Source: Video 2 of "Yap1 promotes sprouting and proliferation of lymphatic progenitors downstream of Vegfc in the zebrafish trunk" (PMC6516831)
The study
The authors use zebrafish mutants, cell transplantation and live reporters to ask what the Hippo pathway effector Yap1 does in the lymphatic vessels of the embryonic trunk. YAP is a transcriptional co-factor regulated in part by its entry into the nucleus.

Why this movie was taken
It is part of the basic description of the YAP reporter in parachordal lymphatic endothelial cells (PLs), with no mutation or treatment mentioned. Embryos carry fli1a:EGFP-YAP (green, human YAP fused to EGFP in the vasculature) and fli1a:H2B-mCherry (red, endothelial nuclei). Live embryos, anaesthetised and mounted on their side in agarose, were filmed from 2 days post fertilisation by high-speed spinning disc confocal, one z-stack per minute for 90 min; the printed clock runs from 00:00 to 01:30 (h:min). Left panel: green and red together; middle: green only; right: EGFP intensity as a heatmap within PL nuclei only (in the paper's heatmaps, red means high). A scale bar is drawn; its length is not stated.

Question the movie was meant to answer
How does the EGFP-YAP signal in individual PL nuclei behave over a short developmental period?

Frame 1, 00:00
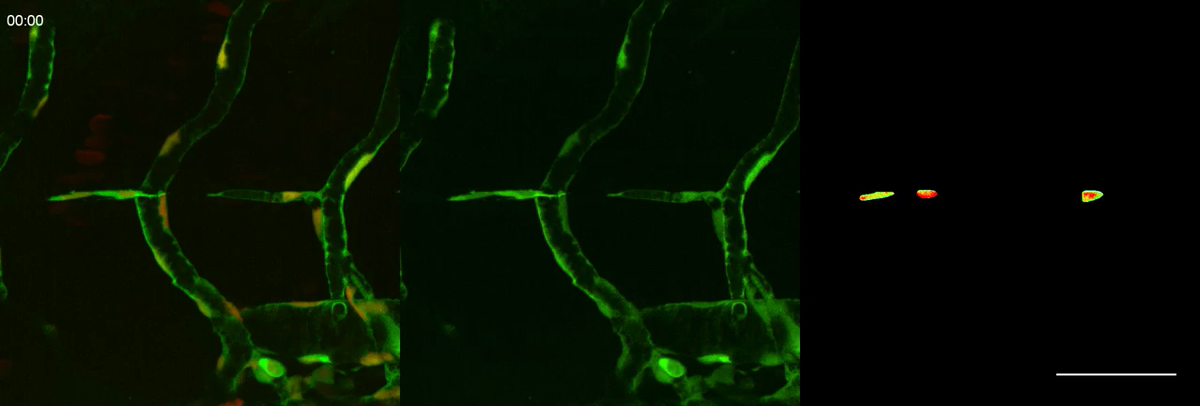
In the trunk of this 2-day embryo, intersegmental vessels rise from the axial vessels, and parachordal lymphatic endothelial cells (PLs) stretch between them along the horizontal myoseptum. From other work, lymphatic precursors leave the cardinal vein under Vegfc–Vegfr3 (Flt4) signalling, collect at the myoseptum, then migrate to build the trunk lymphatics (PMC8205915). Active Hippo kinases phosphorylate YAP and hold it in the cytoplasm; unphosphorylated YAP enters the nucleus and regulates genes with TEAD factors. H2B-mCherry identifies the nuclei, so the movie can follow how much EGFP-YAP each PL nucleus holds. Because the human fusion is driven by fli1a, nuclear intensity depends on total reporter level as well as import and export.

The PLs are already at the myoseptum, elongated and still touching the intersegmental vessels. One strand contains two nuclei and narrows to a thin neck just inside the outer one. The other has one nucleus near its vessel and reaches out with a long process ending in a fine tip, a shape that suggests a migrating cell; most of that process is a clear space inside a thin EGFP-YAP-bearing rim, probably a fluid-filled vacuole. EGFP-YAP also fills PL cytoplasm, so it is not confined to nuclei. All three mapped nuclei contain signal, but unequally: two have substantial high-intensity areas, while the outermost nucleus of the paired strand is mostly intermediate. The cells therefore probably start with different nuclear YAP levels, though one time point cannot show whether these are stable.

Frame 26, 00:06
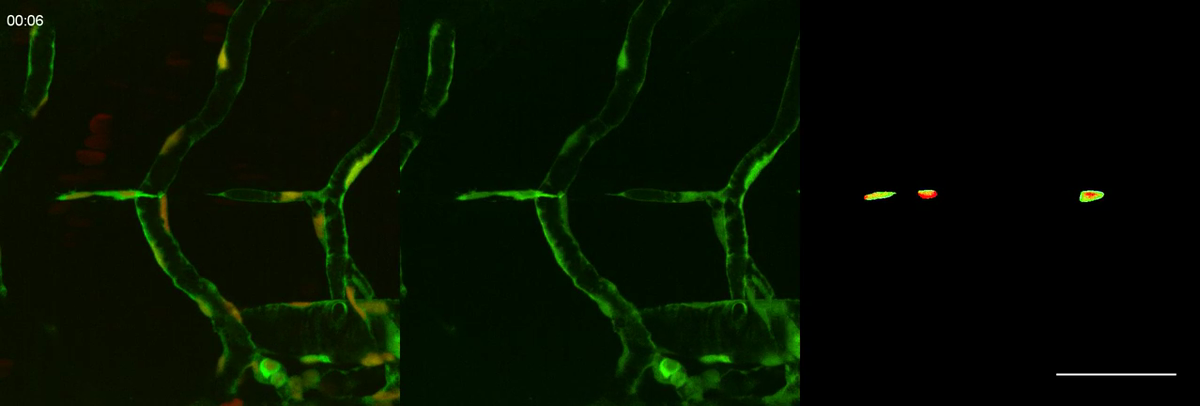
The outer PL of the paired strand draws back toward its intersegmental vessel while keeping contact with it. Its free tip retreats steadily over these six minutes, by about a quarter of its nucleus's length, and the outer end of its nucleus follows, so the nucleus becomes a little shorter. Because the vessel stays in place, this is probably true cell movement, with actomyosin contraction or loss of adhesion at the tip pulling in the leading end; actin and adhesions are not labelled here. The PL on the neighbouring vessel keeps its fine tip in place while the clear compartment in its process swells, the process widening by about a fifth, so the two strands are behaving independently.

EGFP-YAP remains in all three PL nuclei. The inner nucleus of the pair stays mostly high, and the outer one stays mainly intermediate, with high signal at its distal end. This weighs against rapid wholesale import or export on this timescale. Small shifts in the high-intensity areas could simply reflect nuclei changing shape or tilt.

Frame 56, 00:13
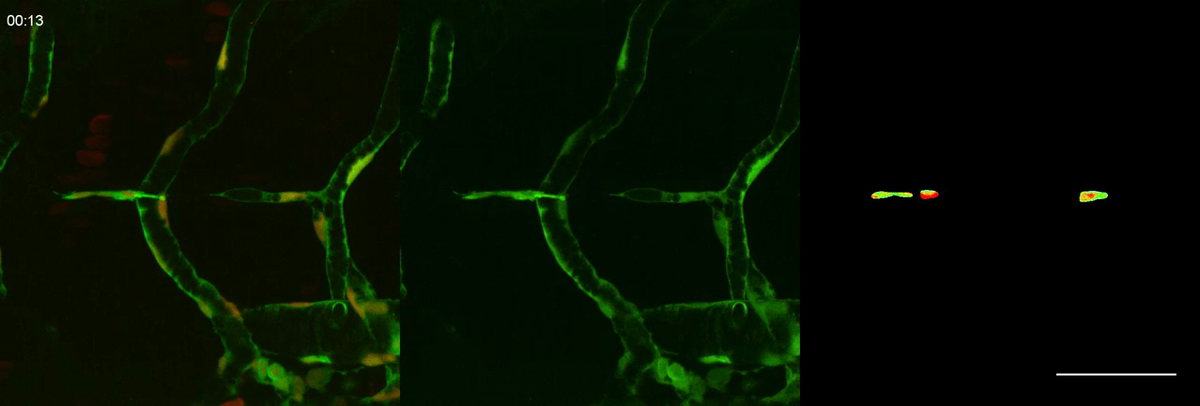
The outer PL of the paired strand keeps withdrawing and pushes its nucleus through the narrow neck of the strand toward the intersegmental vessel. The tip of its cell body retreats further, at about the same pace as before, while a fine filopodium-like spike appears beside it by about 00:12 and reaches outward. Between about 00:07 and 00:11 the inner end of the nucleus slides quickly through the neck and the outer end follows more slowly, so the nucleus stretches, takes a thin waist exactly at the neck and nearly closes the gap to its neighbour. In other migrating cells, nuclei pass tight spaces by a mix of pulling and pushing forces (PMC11338266); either could act here, but neither is labelled.

Despite this deformation, the outer nucleus keeps mainly intermediate EGFP-YAP with higher patches near its ends, and the inner one stays largely high. Mechanical force drives YAP into nuclei of cultured cells (PMC5868995), but no rise follows here. The thin waist would itself alter measured intensity. The neighbouring strand's nucleus lengthens slightly toward its vessel, with a similar mixed signal, while the clear compartment in that cell's process rounds up into one plump oval.

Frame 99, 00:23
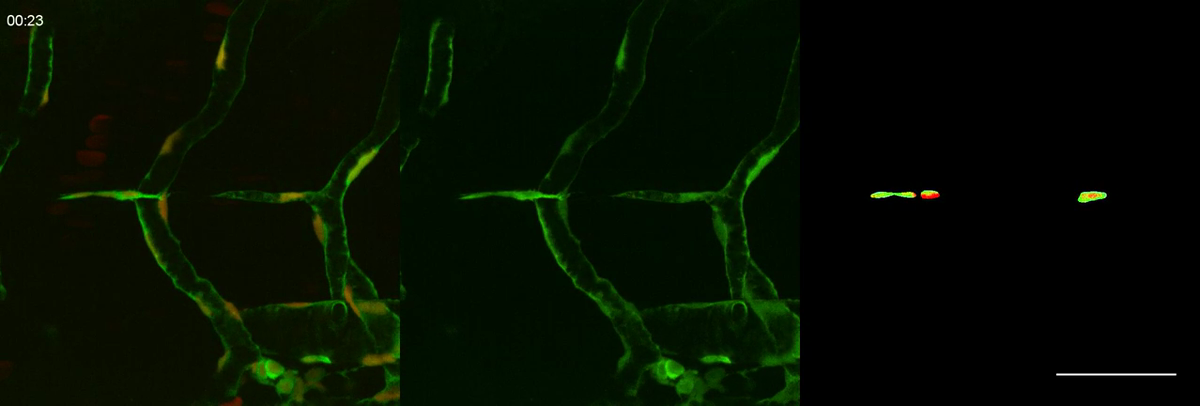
The PL on the neighbouring vessel loses a large clear compartment from its process. The oval space has a thin EGFP-YAP-bearing rim and a dark interior, so it is probably a fluid-filled vacuole squeezing the cytoplasm to the edge. It stays inflated until about 00:17, a bright partition crosses it at about 00:20, and by 00:23 it has given way to a slimmer process with small clear pockets. The tip moves little, so this is loss of internal volume rather than retraction. In other zebrafish endothelial cells, vacuoles continuously fuse, grow, shrink and disappear (PMC3899873), so it may have fragmented or released its fluid; a pocket between folded membranes is an alternative, since no membrane or fluid marker is present.

That cell's nucleus keeps mixed EGFP-YAP throughout, so the collapse triggers no obvious import or export. In the paired strand, the outer PL stops withdrawing by about 00:20 and its side filopodium disappears. Its nucleus remains stretched, with the waist still held at the neck as the inner lobe grows and the outer lobe shrinks, which suggests the nucleus is feeding through a fixed constriction. It shows a little more high signal at its inner end, while its neighbour stays largely high. The cell-to-cell difference therefore persists.

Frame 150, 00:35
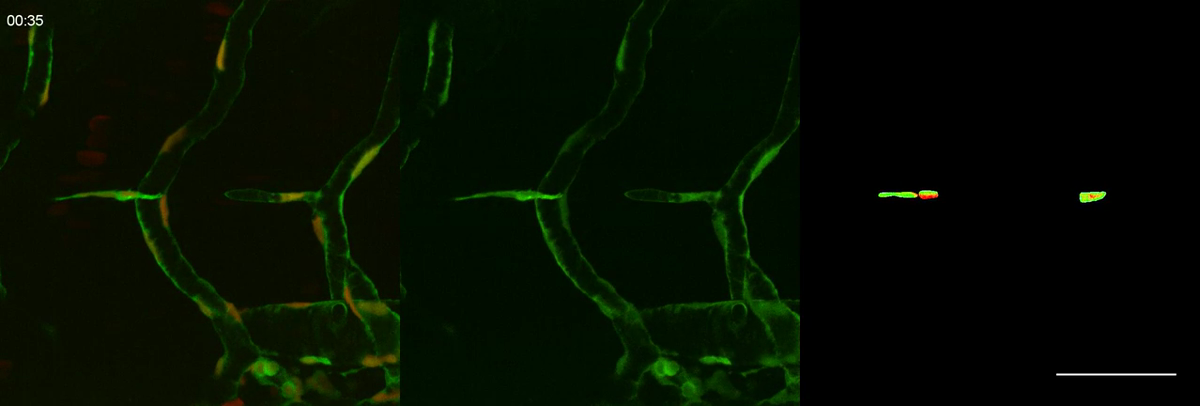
The PL on the neighbouring vessel re-forms a clear compartment in its process. The process is at its narrowest at about 00:26; meanwhile a dense plug of EGFP-YAP-bearing cytoplasm travels from mid-process back toward the nucleus, and clear space opens behind it. One oval space is recognisable by about 00:30 and plain by 00:35, while the fine tip draws back and becomes blunt. The earlier collapse was therefore not a lasting loss: pockets probably fused or took in fluid again, although a reopened fold between membranes remains possible.

In the paired strand, the outer PL draws in the distal end of its nucleus, so the nucleus shortens and almost touches its neighbour. The waist stays at the same place on the strand, now with more of the nucleus on the vessel side than outside, so the nucleus is still passing through the neck. The cell's free tip simultaneously extends slightly away from the vessel as a thin process, so nuclear position and tip movement are uncoupled.

The inner nucleus still holds the most EGFP-YAP. High-signal areas shrink somewhat there and in the neighbouring strand's nucleus, but vessel walls away from nuclei dim by a similar fraction, so bleaching is a sufficient explanation; selective export is not established.

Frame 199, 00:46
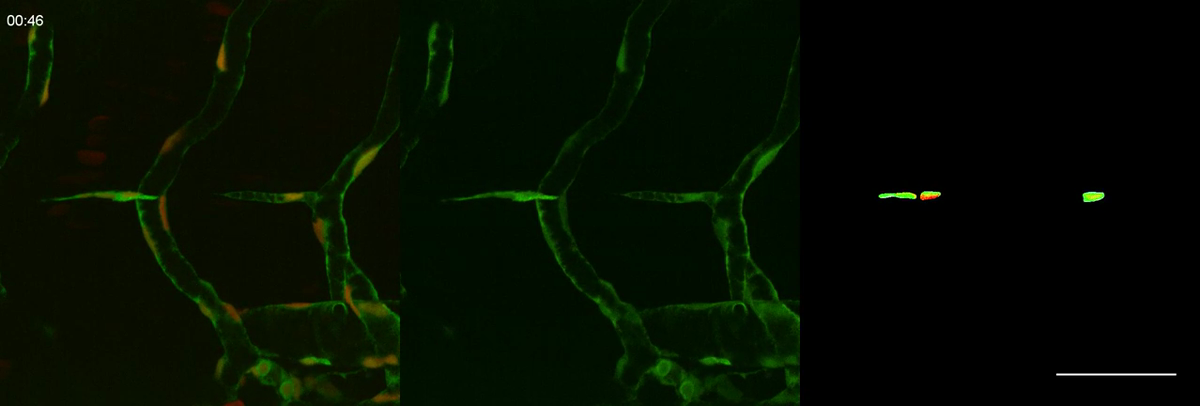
The PL on the neighbouring vessel empties its clear compartment a second time, so the swelling is a repeating cycle. The oval space persists until about 00:41, cross-partitions carrying EGFP-YAP divide it at about 00:42, and by 00:46 the process is narrower, with a row of small pockets. Its blunt end sends out a fine tip again. Tip shape does not simply follow filling, since the first swelling carried a long fine tip and the second a blunt one.

In the paired strand, the outer PL extends its free tip further from the vessel while its nucleus stays nearly in place, still waisted at the neck. A small gap reopens as the inner nucleus shifts slightly toward the vessel.

The neighbouring nucleus shortens, its outline shrinking by about a fifth. It loses most of its remaining high EGFP-YAP patches by about 00:42 and becomes almost uniformly intermediate. High signal also recedes in the inner paired nucleus, which still ranks highest. On average each nucleus dims by only about a tenth, gradually, as the vessels do, so bleaching could account for the lost patches; modest net export is possible but not shown.

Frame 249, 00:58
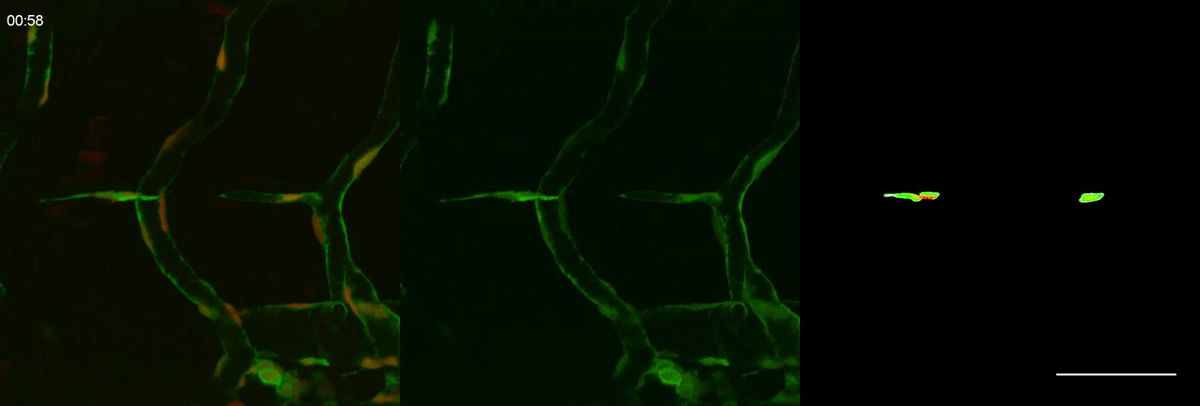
The PL on the neighbouring vessel refills its clear compartment. Refilling starts at the far end of the process: cross-partitions still divide it at 00:48, an oval space opens behind the tip by 00:50 as dense cytoplasm packs toward the nucleus, and small pockets persist nearer the nucleus for several minutes before most disappear. This repeats the order of the previous refilling and suits pockets fusing or draining into one vacuole, though unfolding membrane remains possible. The fine tip holds its place throughout.

In the paired strand, the outer PL feeds more of its nucleus through the neck: the part outside shrinks to a thin tail, the inner part closes the gap and by 00:58 slightly overlaps its neighbour. The free tip, now far out on a thin process, stays put, so again the nucleus moves without the tip.

The neighbouring nucleus stays intermediate in EGFP-YAP through the refilling, so volume change again brings no clear import. The inner paired nucleus keeps a strip of high signal, and the outer one is high mainly where they meet, where overlap could mix their signals.

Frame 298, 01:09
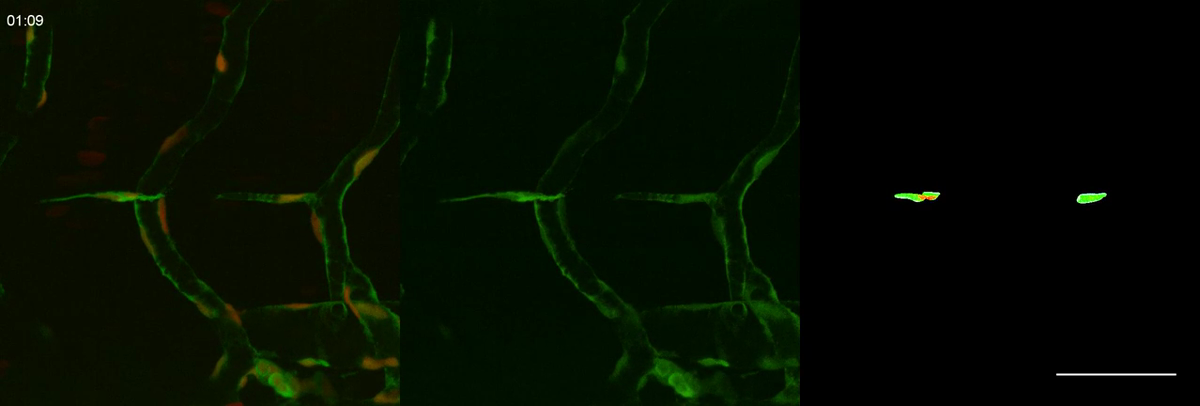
The PL on the neighbouring vessel empties its clear compartment a third time, and the cycle now looks regular. The oval space still holds at 01:00, begins to divide near the nucleus by 01:01, and by 01:03 partitions carrying EGFP-YAP cross the whole process, which narrows to its slimmest at about 01:06. By 01:09 its far end is clearing again while pockets remain nearer the nucleus. The main space was first divided at about 00:20, 00:42 and 01:02, roughly every 20 minutes. Emptying and refilling each take only a few minutes, with no clear difference in speed, which would suit a vacuole that repeatedly breaks up and re-fuses, perhaps under cortical contraction; this is a guess. The fine tip edges outward slightly, so the process does not retract.

In the paired strand, the outer PL pulls the last of its nucleus through the neck at about 01:02. The waist disappears and the nucleus compacts against its neighbour, while the free tip stays put.

The neighbouring nucleus lengthens yet remains intermediate. Its mean EGFP-YAP and H2B-mCherry both dip as its outline widens, as expected if it flattens, so a third collapse again brings no clear import or export. High signal persists mainly where the paired nuclei overlap, so their individual levels are now hard to rank.

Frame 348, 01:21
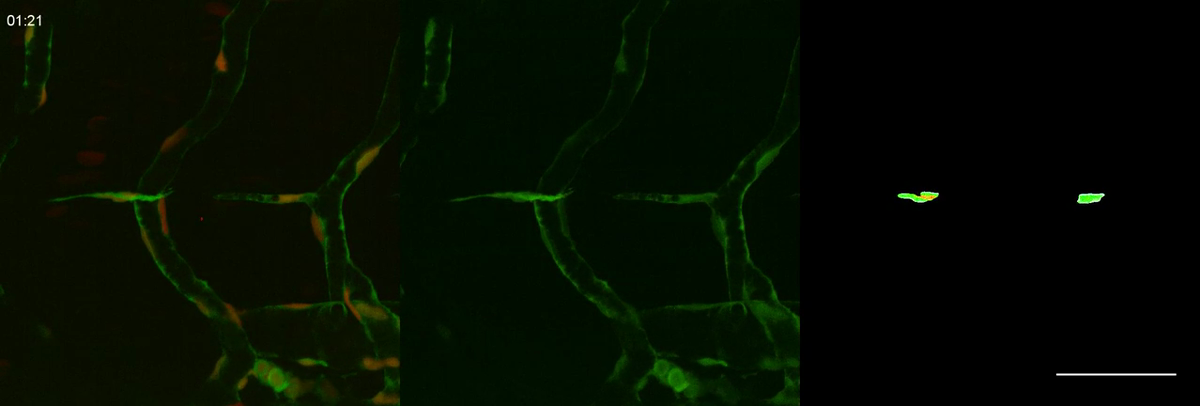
The PL on the neighbouring vessel runs another filling and emptying cycle. Partitions fade by about 01:13, and by 01:15 a clear space bounded by a thin EGFP-YAP rim reaches from the tip to the cytoplasm around the nucleus. Cross-partitions return beside the nucleus by 01:19 and cross the main space at about 01:20; by 01:21 pockets line the inner part while the far end is still partly clear. This comes 18 to 19 minutes after the previous division, after gaps of about 22 and 20, so the rhythm holds, if slightly quickening, and this swelling is slimmer than the first two. Breakup starting beside the nucleus suits local constriction or folding of the vacuole membrane, though neither is labelled. The tip barely moves.

In the paired strand, the outer PL draws its free tip back slightly, and where the strand's opposite end meets the vessel, fine filopodium-like spikes reach just past it, suggesting continued probing.

EGFP-YAP stays intermediate in the neighbouring nucleus and highest where the paired nuclei overlap, so another volume cycle passes without clear import or export.

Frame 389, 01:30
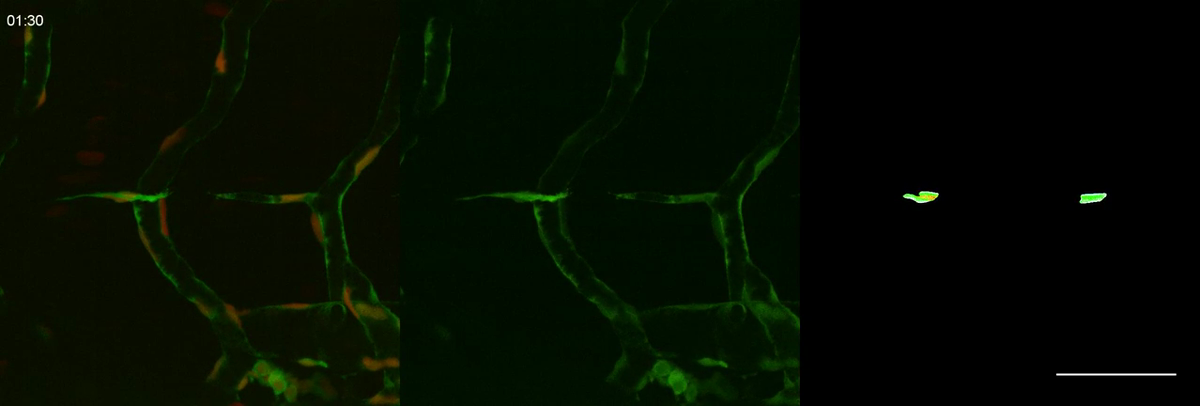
The PL on the neighbouring vessel finishes emptying its process and begins to refill it. The process is narrow and packed with EGFP-YAP until about 01:27; then a longer clear space opens in its inner half, beside the nucleus, while the far end stays dense. The two earlier refillings whose start was clear began behind the tip, so the starting point is not fixed. Pockets are probably merging again, though the movie ends before another full swelling.

In the paired strand, the outer PL retracts faster. Its free tip withdraws further and the outer end of its nucleus follows, increasing the overlap with its neighbour. The fine spikes beyond the vessel shorten and change shape but are still present at the end, so probing there continues.

The neighbouring nucleus shifts slightly toward its vessel and stays intermediate in EGFP-YAP; the highest signal remains where the paired nuclei overlap. Across 90 minutes, every tracked nucleus retained EGFP-YAP and lost about 40 to 50% of it gradually, without pulses, close to the loss in vessel walls, despite repeated changes in cell and nuclear shape. Nuclear YAP thus appears fairly stable here, but bleaching and overlap limit comparison, and the reporter does not measure target-gene activity.

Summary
In this 2-day trunk, parachordal lymphatic endothelial cells (PLs) occupy the horizontal myoseptum while contacting intersegmental vessels. From other work, Hippo kinases hold phosphorylated YAP in the cytoplasm, and unphosphorylated YAP enters the nucleus to work with TEAD factors. EGFP-YAP is present in PL cytoplasm and in all three mapped nuclei throughout.

In the paired strand, the outer PL withdrew its free tip until about 00:20, sent it out again as a thin process by 00:48, held it, and withdrew it after about 01:12. Meanwhile its nucleus moved steadily toward the vessel through a fixed narrow neck in the strand: the inner end passed at 00:07–00:11, a waist stayed at the neck, and the outer end cleared it at about 01:02. The nucleus overlapped its neighbour from about 00:58.

The neighbouring PL kept a long process whose clear compartment repeatedly filled and broke into small pockets, the main space dividing at about 00:20, 00:42, 01:02 and 01:20. It was beginning to refill at 01:30.

High nuclear EGFP-YAP, uneven at the start, gave way largely to intermediate levels, with no clear link to these shape changes.

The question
The movie answers this partly. Each PL nucleus retains EGFP-YAP at its own level. At 00:00 all three contain high signal in differing amounts. By 00:46 the single nucleus is almost uniformly intermediate, while the inner paired nucleus still holds a high patch; by 01:09 and 01:30 high signal remains mainly where the paired nuclei overlap. The fall is gradual, without pulses or complete exclusion: about 50% in the single and outer nuclei and 40% in the inner region, where overlap affects later readings. Vessel walls away from nuclei lose about 47%, so bleaching over 91 stacks could explain most of it. In the paper's movie with a stack every 20–22 minutes (Video 3), vessel EGFP-YAP does not dim over the first 75 minutes, which supports this, though embryo and settings differ. Selective export from PL nuclei is therefore not shown. Overlap prevents separate late readings of the pair, and three nuclei in one embryo cannot establish typical behaviour.

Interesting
1. The process of one PL fills and empties about every 20 minutes. This could be a vacuole exchanging fluid, or a lumen-like or folded membrane space; endothelial vacuoles elsewhere fuse, grow, shrink and disappear (PMC3899873). The cycling is clear; its identity is uncertain. A membrane reporter plus dextran injected into the blood would show whether the space is enclosed or connected to the vessel, and actomyosin inhibition would test whether contraction empties it.

2. The outer PL feeds its nucleus through a fixed neck toward the vessel over about 55 minutes, while its tip withdraws, extends or holds still. The fixed waist and the uncoupling are clear; whether the neck is a cell junction, matrix or cortical ring, and what drives the nucleus, are guesses. A junction reporter and live actin and microtubule reporters, with brief inhibition of each, could separate these.

3. Four intersegmental vessel nuclei lose about 70% of their EGFP-YAP while their H2B-mCherry falls by about 30%; PL nuclei lose only 40–50% of their EGFP-YAP. Uniform bleaching would not give this difference, so vessel nuclei may also lose YAP, but depth or uneven illumination could contribute; I am moderately sure. In zebrafish head vessels, reduced circulation lowers endothelial Yap/Taz reporter activity (PMC4895351), so weakened flow during mounting is one guess. Blood-flow recording, a fli1a-driven free-EGFP control and nuclear-to-cytoplasmic ratios would test it.

